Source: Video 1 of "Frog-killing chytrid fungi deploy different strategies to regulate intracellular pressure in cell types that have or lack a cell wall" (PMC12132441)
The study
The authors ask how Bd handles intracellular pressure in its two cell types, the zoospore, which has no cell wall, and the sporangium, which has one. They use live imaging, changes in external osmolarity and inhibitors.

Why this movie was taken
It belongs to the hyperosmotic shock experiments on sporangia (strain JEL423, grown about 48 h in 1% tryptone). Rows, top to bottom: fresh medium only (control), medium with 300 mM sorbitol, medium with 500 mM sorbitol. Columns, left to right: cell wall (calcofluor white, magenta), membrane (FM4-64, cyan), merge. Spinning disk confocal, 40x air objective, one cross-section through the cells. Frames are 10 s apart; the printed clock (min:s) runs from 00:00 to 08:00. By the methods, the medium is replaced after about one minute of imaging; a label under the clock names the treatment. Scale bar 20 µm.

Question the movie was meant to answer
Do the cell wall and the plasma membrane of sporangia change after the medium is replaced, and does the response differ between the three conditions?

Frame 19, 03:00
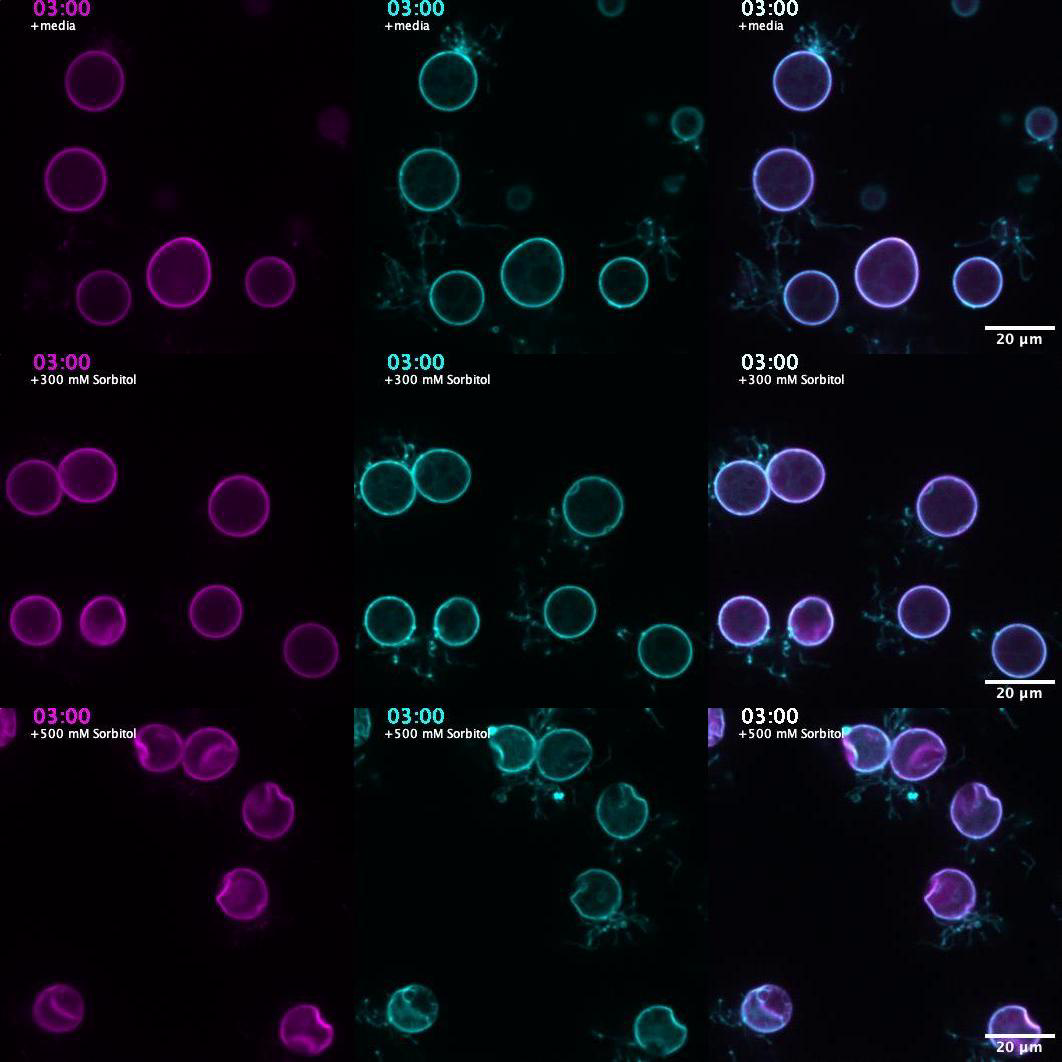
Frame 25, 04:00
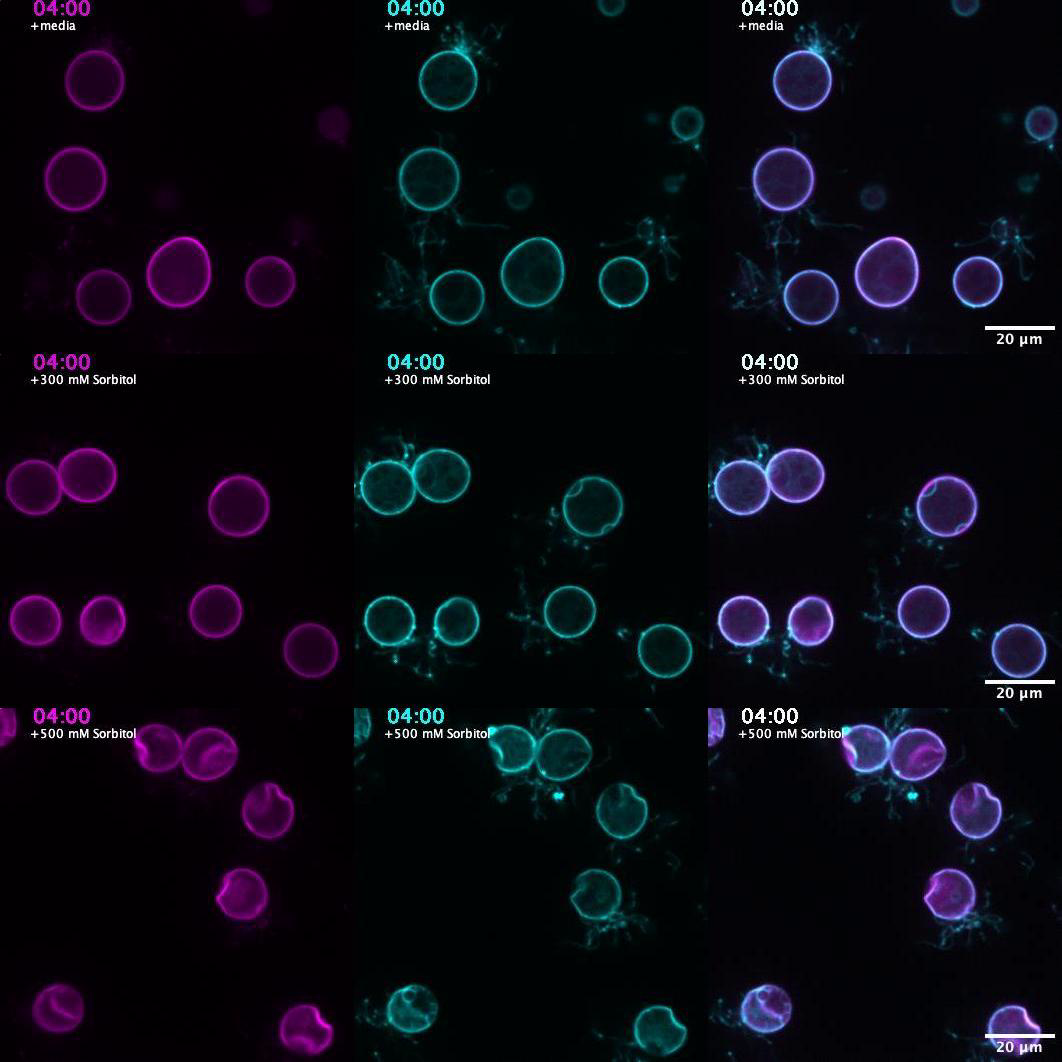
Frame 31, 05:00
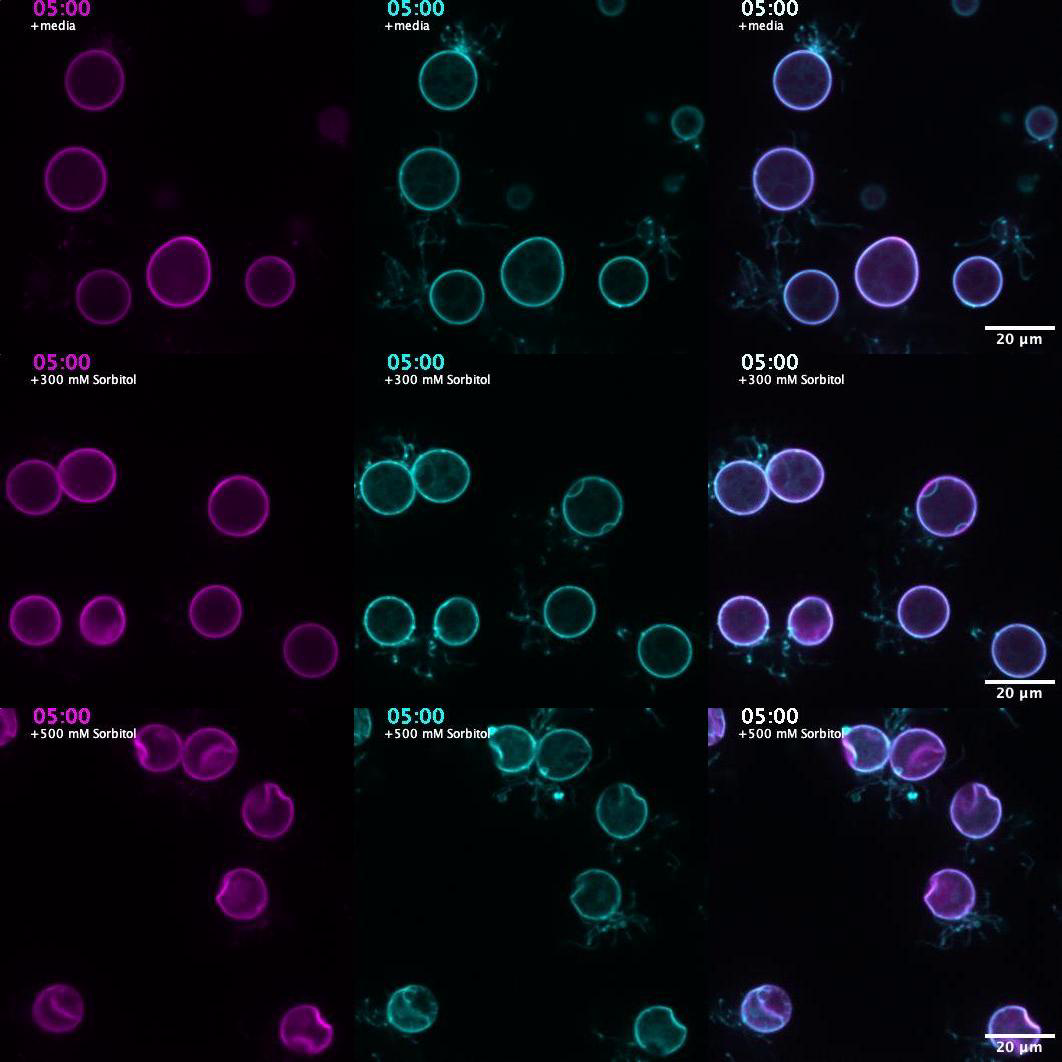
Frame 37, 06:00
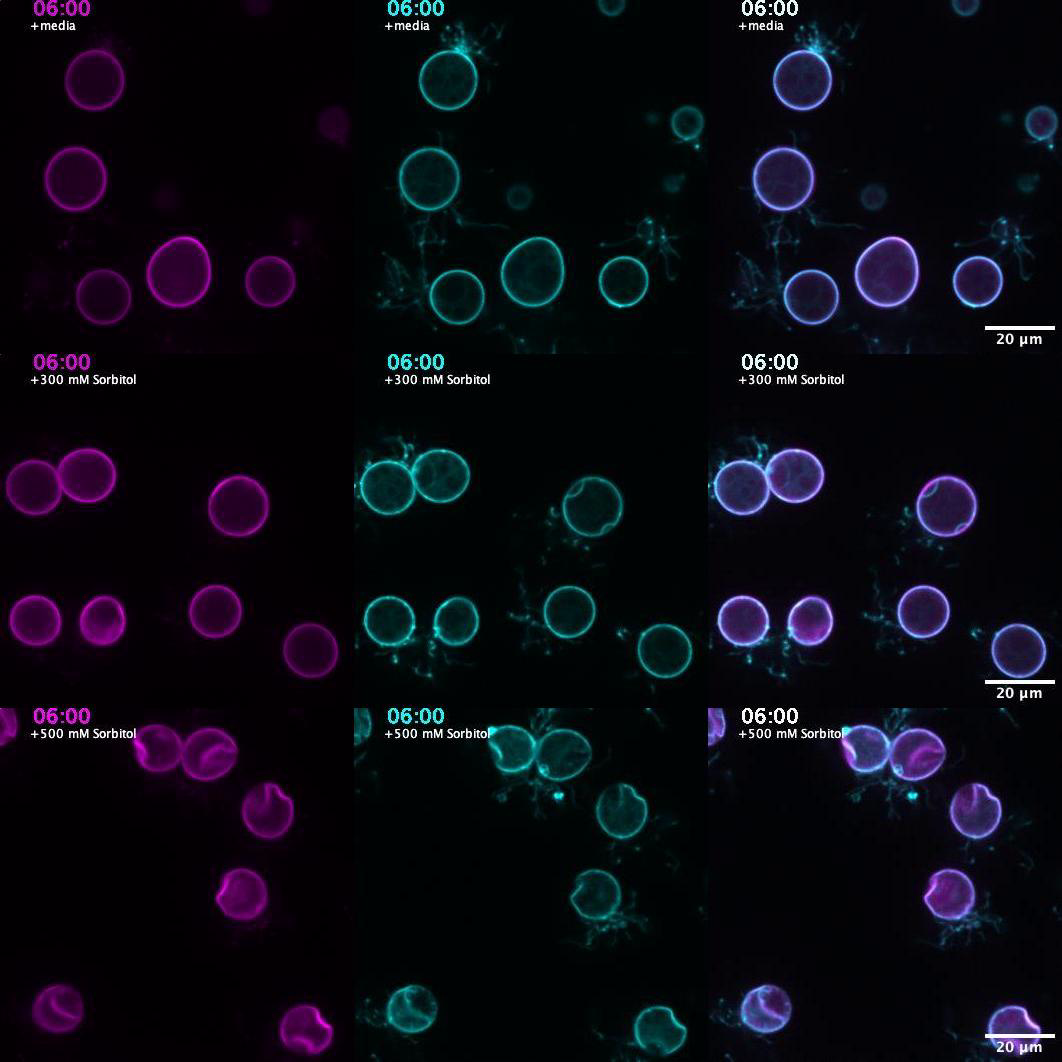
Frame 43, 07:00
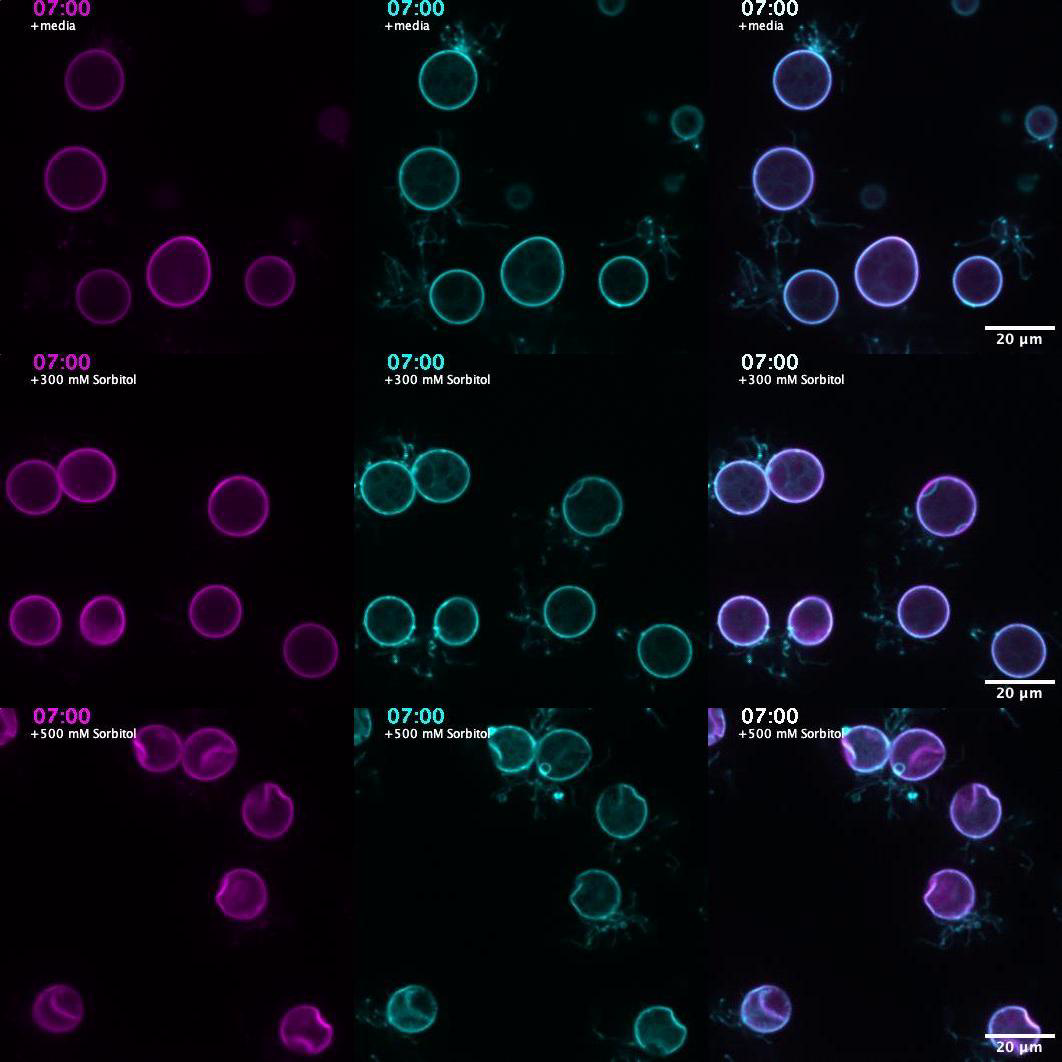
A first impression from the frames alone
Delayed, site-fixed and reversible membrane pockets under a round wall. Seen: no pocket is evident at 02:40, although the cell has already shrunk. At about 02:50 FM4-64 bows inward at two sites nearly across the cell from each other. Both deepen, hold without spreading, then become shallower together after about 06:00, while the wall stays smooth. Inference: the delay fits wall recoil taking up the first water loss, and peeling starting only once recoil is spent. Fixed edges suggest stronger membrane-wall attachment around weak patches. Simultaneous retreat suggests that the whole protoplast regains a little volume before the wall re-stretches, so pocket depth could report recovery earlier than cell diameter does. Neither pocket sits at the visible rhizoid side, so the sites may be special wall regions, which is a guess.

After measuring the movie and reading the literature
Membrane pockets open late, then partly close
In one chytrid sporangium out of seven in 300 mM sorbitol, the membrane came away from the wall at two opposite spots about a minute after shrinkage began and then partly returned, and the movie cannot say whether the wall closed in on the cell or the cell took up water.

A walled cell in strong solution loses water. Its stretched wall first recoils with the protoplast; if loss continues, the membrane leaves the wall. One of seven measured sporangia at 300 mM shows this, none of five controls.

First, the limits. There is one cell, one optical section, no volume marker and no fluid dye. Timing and shape are seen; adhesion, special patches and the cause of closing are untested.

The pockets are real. Two continuous arcs form at about 225° and 56°, and membrane signal at the outer rim halves over them, which favours separation over a vacuole under attached membrane. The paper arrows both in this same cell. First inward signal comes at 02:30-02:40, with wall area near 90%. Depth peaks at 2.5 and 1.7 µm around 05:00-05:10 and is 1.6 and 0.85 µm at 08:00. Delay and partial closing stand.

Three parts of the first reading do not. The edges are not fixed: both pockets widen while deepening, and at equal depth both are wider on the way out (20° against 32°; 16° against 26°). Recoil is not spent at onset: wall area falls on to 86.4%. And the wall, though round, brightens about 1.6-fold in calcofluor at the larger site. Three other 300 mM cells also exceed the control range without a clear pocket, so brightening does not mark pockets.

Was closing a regain of protoplast volume? I tested this with a volume budget. From frames 30-34 to 45-49 the wall-enclosed volume fell by 1.74±0.17% of the start and the pockets, as spherical caps, by 0.80%, so the protoplast need not have grown. The result held with a membrane-based radius and other thresholds; pockets would have to be twice the cap volume to reverse it. Yet some measurements go the other way. In the last 70 s the wall is flat while the pockets still shrink, giving a 0.6% rise. Flat-section area rises about 2%. Five of six neighbours, two of them poorly fitted, have level or rising wall area late. I leave the two readings about equal. Shared focus drift is unlikely, as only one neighbour shrinks.

Closing is not general: a 500 mM cell forms a membrane ring late and keeps it to the end. The other sporangium movie has no membrane stain.

The paper counts delamination at five minutes and, in the passages read, gives no time course. Reversible concave plasmolysis is known in plants, and joint shrinkage before parting in E. coli. What remains new is a one-cell time course. Z-stacks through a pocket would decide its cause.

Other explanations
1. Protoplast regains volume before the wall re-stretches (first reader): 0.45 as a contribution. For: last 70 s of the volume budget, 2D area, late wall slopes at or above zero in 5 of 6 neighbours. Against: the target's own wall falls -0.44%/min over frames 30-49; cap budget over the whole closing.
2. Shared focal drift: 0.05. It would need about 1.1 µm and shrink neighbours' sections too; only 1 of 6 shrinks. Tilt of this cell alone: 0.05, not testable in one section.
3. Vesicle or vacuole under attached membrane: 0.06. Outer rim halves over both pockets and the arcs join the rim. No fluid dye or plasma-membrane marker exists to close this.
4. Special wall patches: 0.15. No calcofluor difference before shock (1.02, 0.92); brightening comes with detachment at one site. Local fold or compaction: 0.4, untested.
5. Strong adhesion at the edges: edges advance first; a margin pinned on the way back is seen at one pocket and partly at the other. Adhesion itself untested.
6. Compression artefact: under 0.02; pockets persist over 30 frames and are in Fig. 1C.

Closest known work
PMC12132441 (opened) and PMC12818911 (published version, opened in part): same cell or experiment, delamination scored at one time; left as new: the time course.
PMC4844282 (opened in part): plant concave plasmolysis, several pockets, reversible; differs in stiff walls and in re-expansion by dilution or long recovery.
PMC3325977 (opened in part): E. coli shrinks with membrane attached, then the membrane parts mostly at poles; same order, but seconds, and total cell volume rises during parting.
PMC5853952 and PMC7238208 seen in search only.
Left as new: in one Bd cell, delayed opening and partial closing under unchanged sorbitol, with different widths on the way in and out.

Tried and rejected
First multi-cell tracking failed (all areas stayed at 100%) and was redone in a check. Membrane circle fits after frame 19 include the pockets and were not used for volume; a check used only the membrane away from pockets. Fits of touching or creased cells (92,115 and 105,267) and of bright control cell 181,277 are noisy and got little weight; two of the rising neighbours are among them. Fixed-threshold pocket width depends on depth, so the claim was retested with half-depth width and held. An inner line in the right cell of the touching pair is too faint to count; counting it would make 2 of 7. New calcofluor staining at the pocket is unlikely because free dye was washed out. My earlier statement that only two other 300 mM cells brighten locally omitted one at 1.26.

